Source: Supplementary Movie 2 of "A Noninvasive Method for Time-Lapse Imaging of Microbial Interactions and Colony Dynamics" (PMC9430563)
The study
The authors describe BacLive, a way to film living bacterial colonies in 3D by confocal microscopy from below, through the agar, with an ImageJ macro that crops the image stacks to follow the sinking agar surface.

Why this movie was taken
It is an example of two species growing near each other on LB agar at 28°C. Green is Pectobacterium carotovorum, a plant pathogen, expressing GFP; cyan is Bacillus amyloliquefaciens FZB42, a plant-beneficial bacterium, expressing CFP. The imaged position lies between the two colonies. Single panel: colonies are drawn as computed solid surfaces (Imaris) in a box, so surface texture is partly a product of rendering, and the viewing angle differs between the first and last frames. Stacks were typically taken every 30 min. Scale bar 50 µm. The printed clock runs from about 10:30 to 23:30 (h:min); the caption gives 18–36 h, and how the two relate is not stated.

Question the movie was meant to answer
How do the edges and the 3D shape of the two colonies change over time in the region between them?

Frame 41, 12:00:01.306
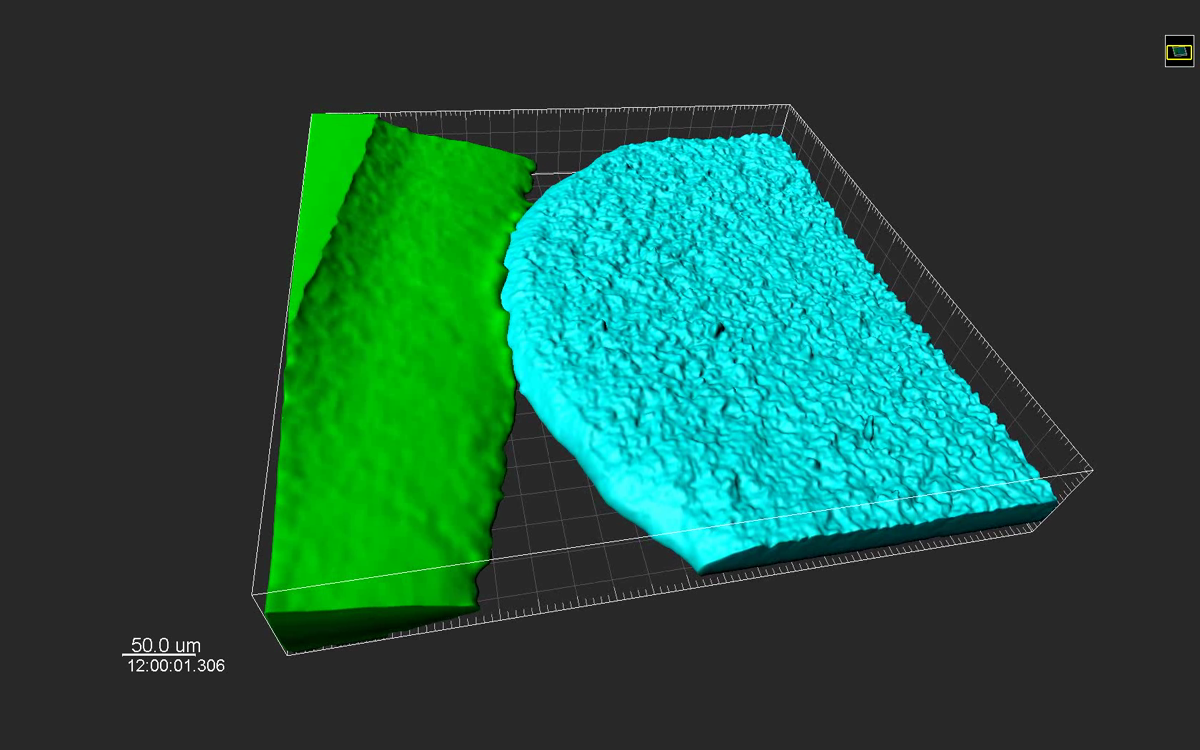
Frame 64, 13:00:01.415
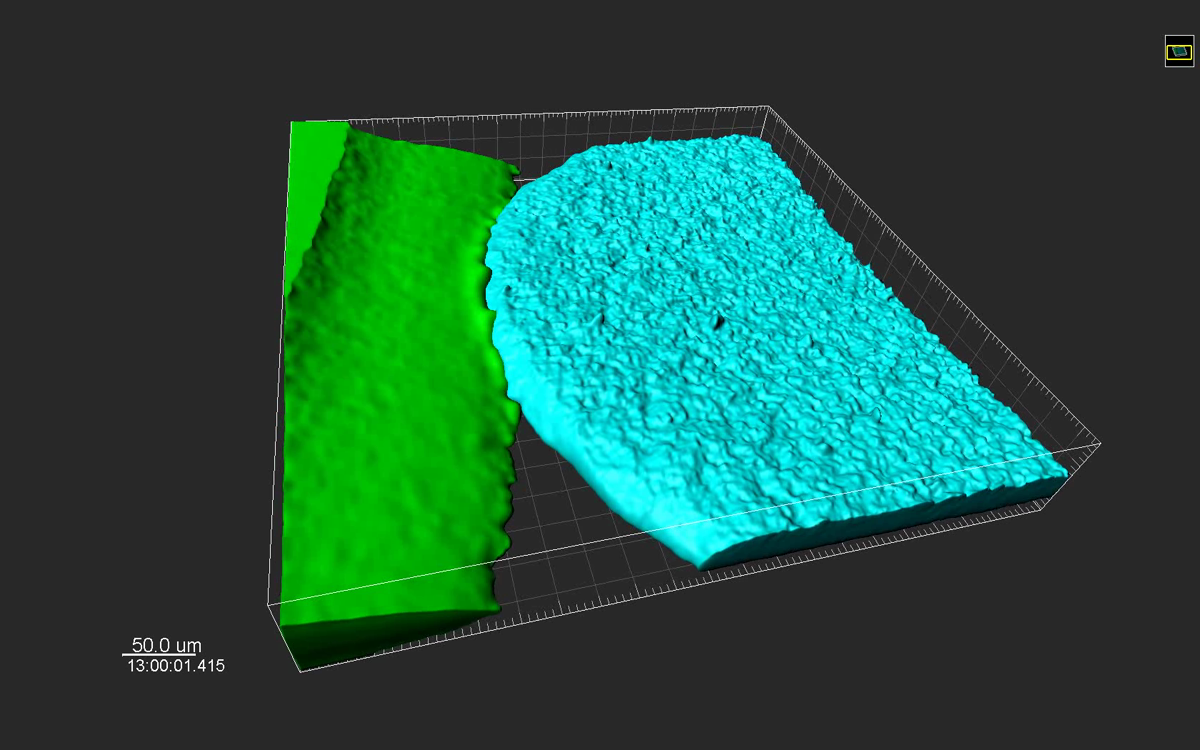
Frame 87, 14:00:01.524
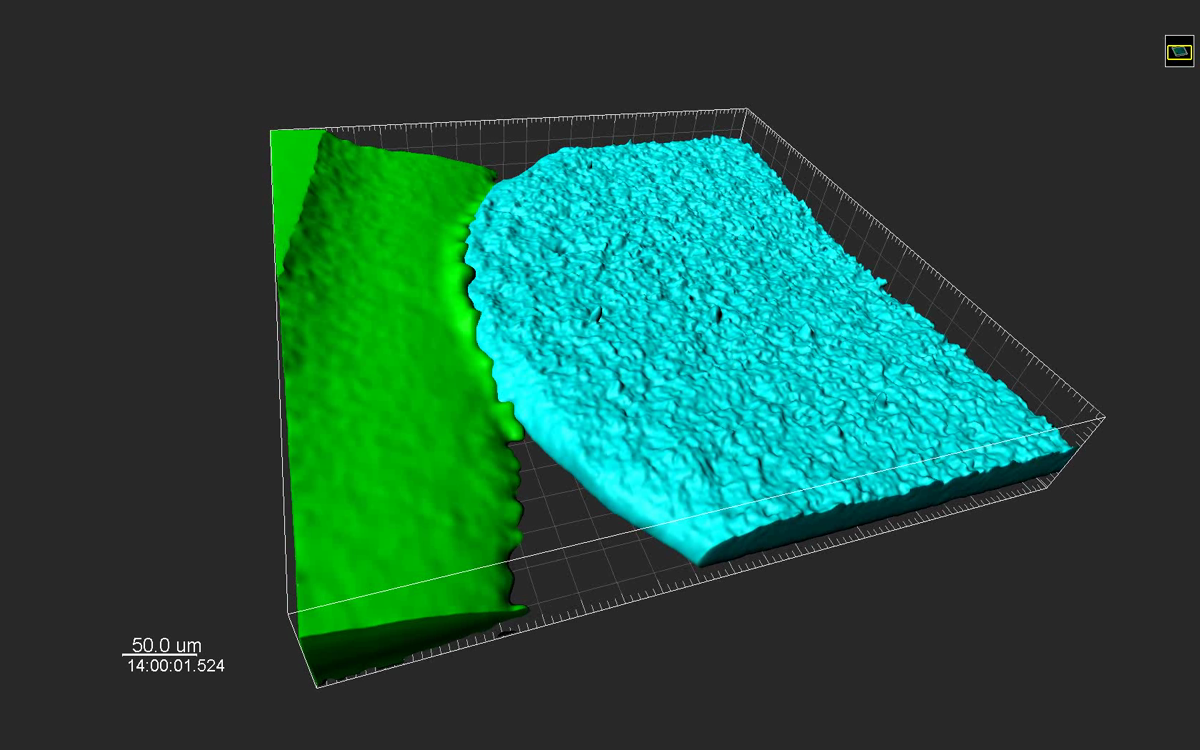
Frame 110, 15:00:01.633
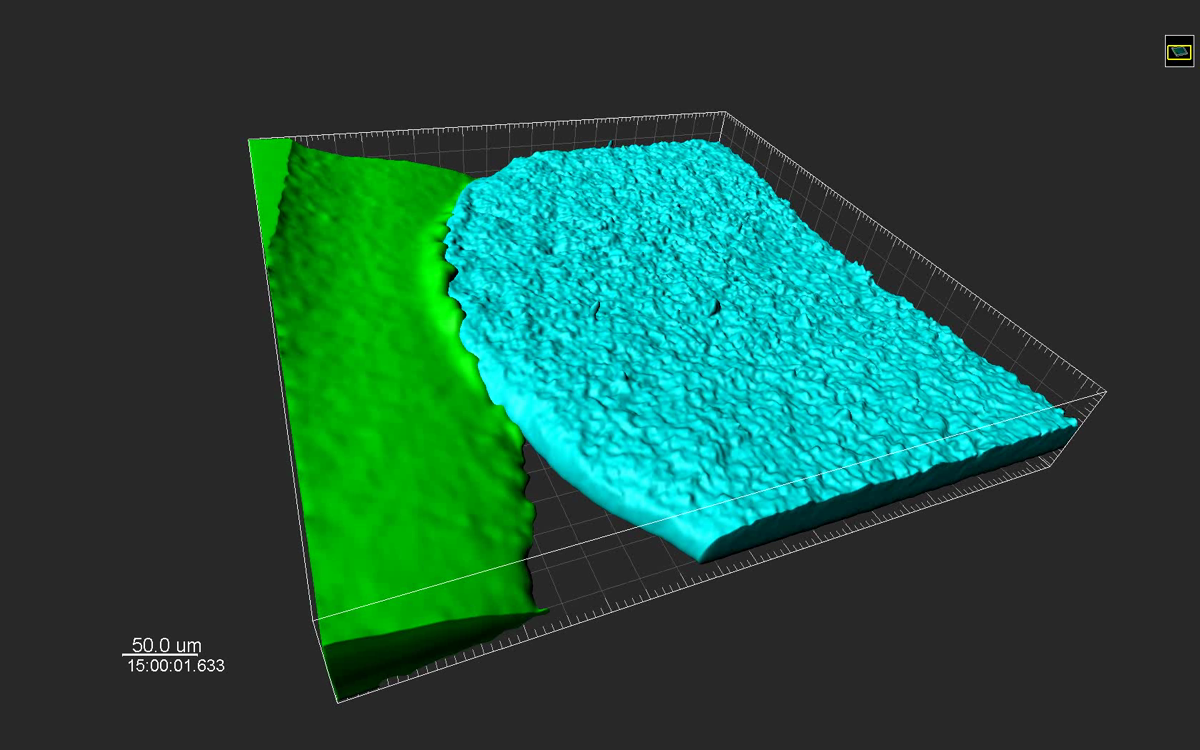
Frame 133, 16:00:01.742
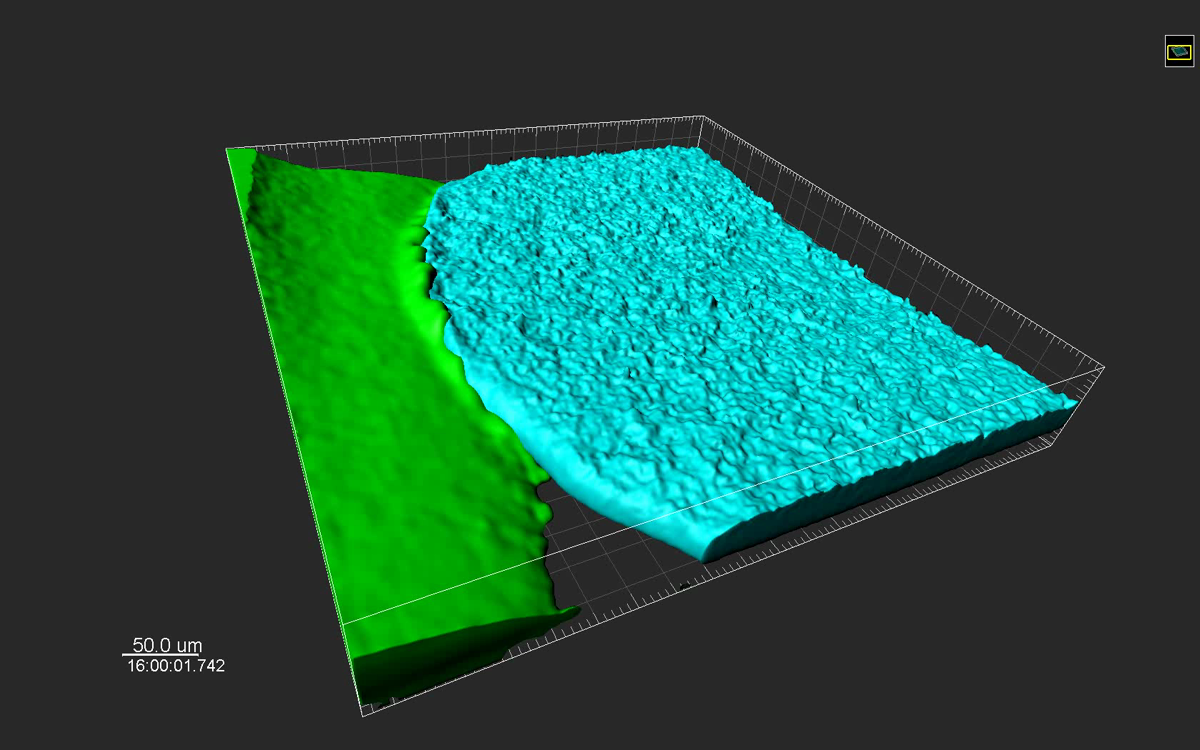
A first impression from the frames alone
The Pectobacterium ridge looks too small to hold all the cells from the ground Bacillus took. Seen: the Bacillus crest moves roughly 100 µm (note estimate) into ground Pectobacterium had held. Over the same hours Pectobacterium gains only a modest ridge, its interior sinks and its near rim recedes. Nothing visible bulges away from the front. Inference: if Bacillus simply ploughed living GFP cells forward, the ridge should grow roughly with the volume swept. By eye it does not, so part of the displaced population may be lysed, compacted, buried under or inside the Bacillus layer, or no longer fluorescent. Each would mean something different: killing and feeding on a neighbour, mechanical displacement, or reporter loss. The volumes have not been measured, and part of Pectobacterium lies outside the box.

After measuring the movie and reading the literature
Pathogen colony thins before the Bacillus front arrives
In the one field filmed, the pathogen's ridge is far too small to hold everything from the ground Bacillus took, mainly because the pathogen's rim had already thinned and turned clear before contact; whether Bacillus caused that is untested.

When Bacillus amyloliquefaciens moves into ground held by Pectobacterium, where does the Pectobacterium go? The first reader saw that the ridge in front of Bacillus looks too small to hold it. In the one field available, that is right, but the reason changes its meaning.

Movie 1 shows the same field in transmitted light from an earlier start, and its outlines project onto the rendered front. Bacillus advances about 120 µm. The ridge crest rises, levels off and slightly drops, and its opaque fringe stays 9-10 µm wide. Using the starting wedge on the cut face as a proxy, the ridge excess is under about a tenth of the section swept. This is an order of magnitude only: surfaces are thresholds and GFP blurs in depth.

Most of the missing material was gone before contact. On the near face, which Bacillus reaches only at the end, the Pectobacterium section halves and the rim pulls back about 33 µm. In Movie 1 the colony turns from opaque to nearly as clear as agar, from the rim inward, in 7 of 7 row bands while Bacillus is still 75-249 µm away. Transmitted light does not depend on GFP, so reporter loss alone does not explain it. No appreciable green lies behind the front or under Bacillus in the paper's side views.

My first version said that this clearing travels with the Bacillus front. A direct test went against that. At equal depth behind the original rim, places farther from Bacillus cleared at about the same time or slightly earlier, and the cleared zone narrows as Bacillus gains on it. The loss is therefore seen, but its cause is not. Long-range action of FZB42 is still the most likely cause, because the paper's plate shows a halo and a colony cut to a crescent on the facing side. Ageing or starvation of the rim, movement out of the open side of the box, or a focus change remain possible. Without a Pectobacterium-alone control or a viability stain none can be excluded, and lysis is inferred.

The paper already reports death and retreat of Pectobacterium, and its figure shows a thick wedge becoming a thin film. It has no volume budget and does not describe clearing before contact. The nearest known case is Streptomyces turning Bacillus colonies translucent at a distance. This is a modest refinement of a known antagonism. The raw stacks, the far side of the Pectobacterium colony and a lone-colony movie would decide the cause.

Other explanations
1. Rim ageing, starvation or drying independent of Bacillus: about 20%. For: clearing depends on depth from the rim, not on Bacillus distance. Against: Fig 3A crescent. No control to decide.
2. Live cells leave the box or spread thin: about 12%. The left edge is open. The left face also gets lower, from clipped at 62 to 30-40 µm, so nothing accumulates in view, but that does not exclude it.
3. Focus, slice or illumination change, and GFP fading: about 13%. For: brightness steps (frames 1-4 and about 40), GFP saturates early, agar sinks during filming. Against: spatially graded clearing; two different channels; no significant bleaching reported by the authors.
4. Pure ploughing of living cells: about 5%. Against: ridge under about 10% of the swept section and levelling off. Some sweep-up at the front is likely.
5. Burial under Bacillus: about 5%. G-B behind the front is 2-6 against 30-107 ahead and no green layer shows in Fig 3E/F; a faint film is not excluded.

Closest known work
Nearest: PMC4672918 (passages read): Streptomyces Mg1 lyses B. subtilis colonies at a distance, seen as a translucent patch on a formerly opaque colony, caused by linearmycins. Same: an opaque colony turns clear near a competitor. Differs: other species, identified cause. Left as new here: only the FZB42-Pectobacterium case, its rim-inward course and the small ridge, with cause unproven.
PMC9430563 (source, read in passages): death, retreat, wall; no budget.
PMC5515258 (passages read): B. subtilis engulfs and eliminates B. simplex, after contact.
PMC4534799 (passages read): FZB42 difficidin and bacilysin lyse Xanthomonas; no colony front.
PMC6478825 (passages read): same group and method, B. subtilis with P. chlororaphis; invasion without widespread death.
PMC6616379 (not opened, search abstract only): B. amyloliquefaciens KC-1 controls P. carotovorum soft rot.

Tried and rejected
Rejected: a clearing zone travelling with the Bacillus front. GFP 60 µm ahead is steady at 70-75 (frames 25-37), but at 100 µm ahead it rises from 24 (frame 7) to 136 (frame 28), within 40 µm it also rises, and brightfield at 100 µm falls from 106 to 81: the cleared zone narrows as Bacillus gains on it. The matched-depth test then showed no earlier clearing near Bacillus.
Also against my reading: within the contact rows some opacity remains ahead of the front (integrated OD 20 at frame 22, 10 at frame 31), while the bottom rows, farther from Bacillus, are clear earlier; part of this is the thinner colony in view there.
Failed or limited: CFP-front segmentation after frame 31, replaced; left face edge-on at frame 133; crest heights at y 200-370 µm discarded as noisy; overlay blending unlikely but a small part possible (R-GFP correlation -0.12 to -0.26). Movies 4-6 (B. subtilis alone) not opened.

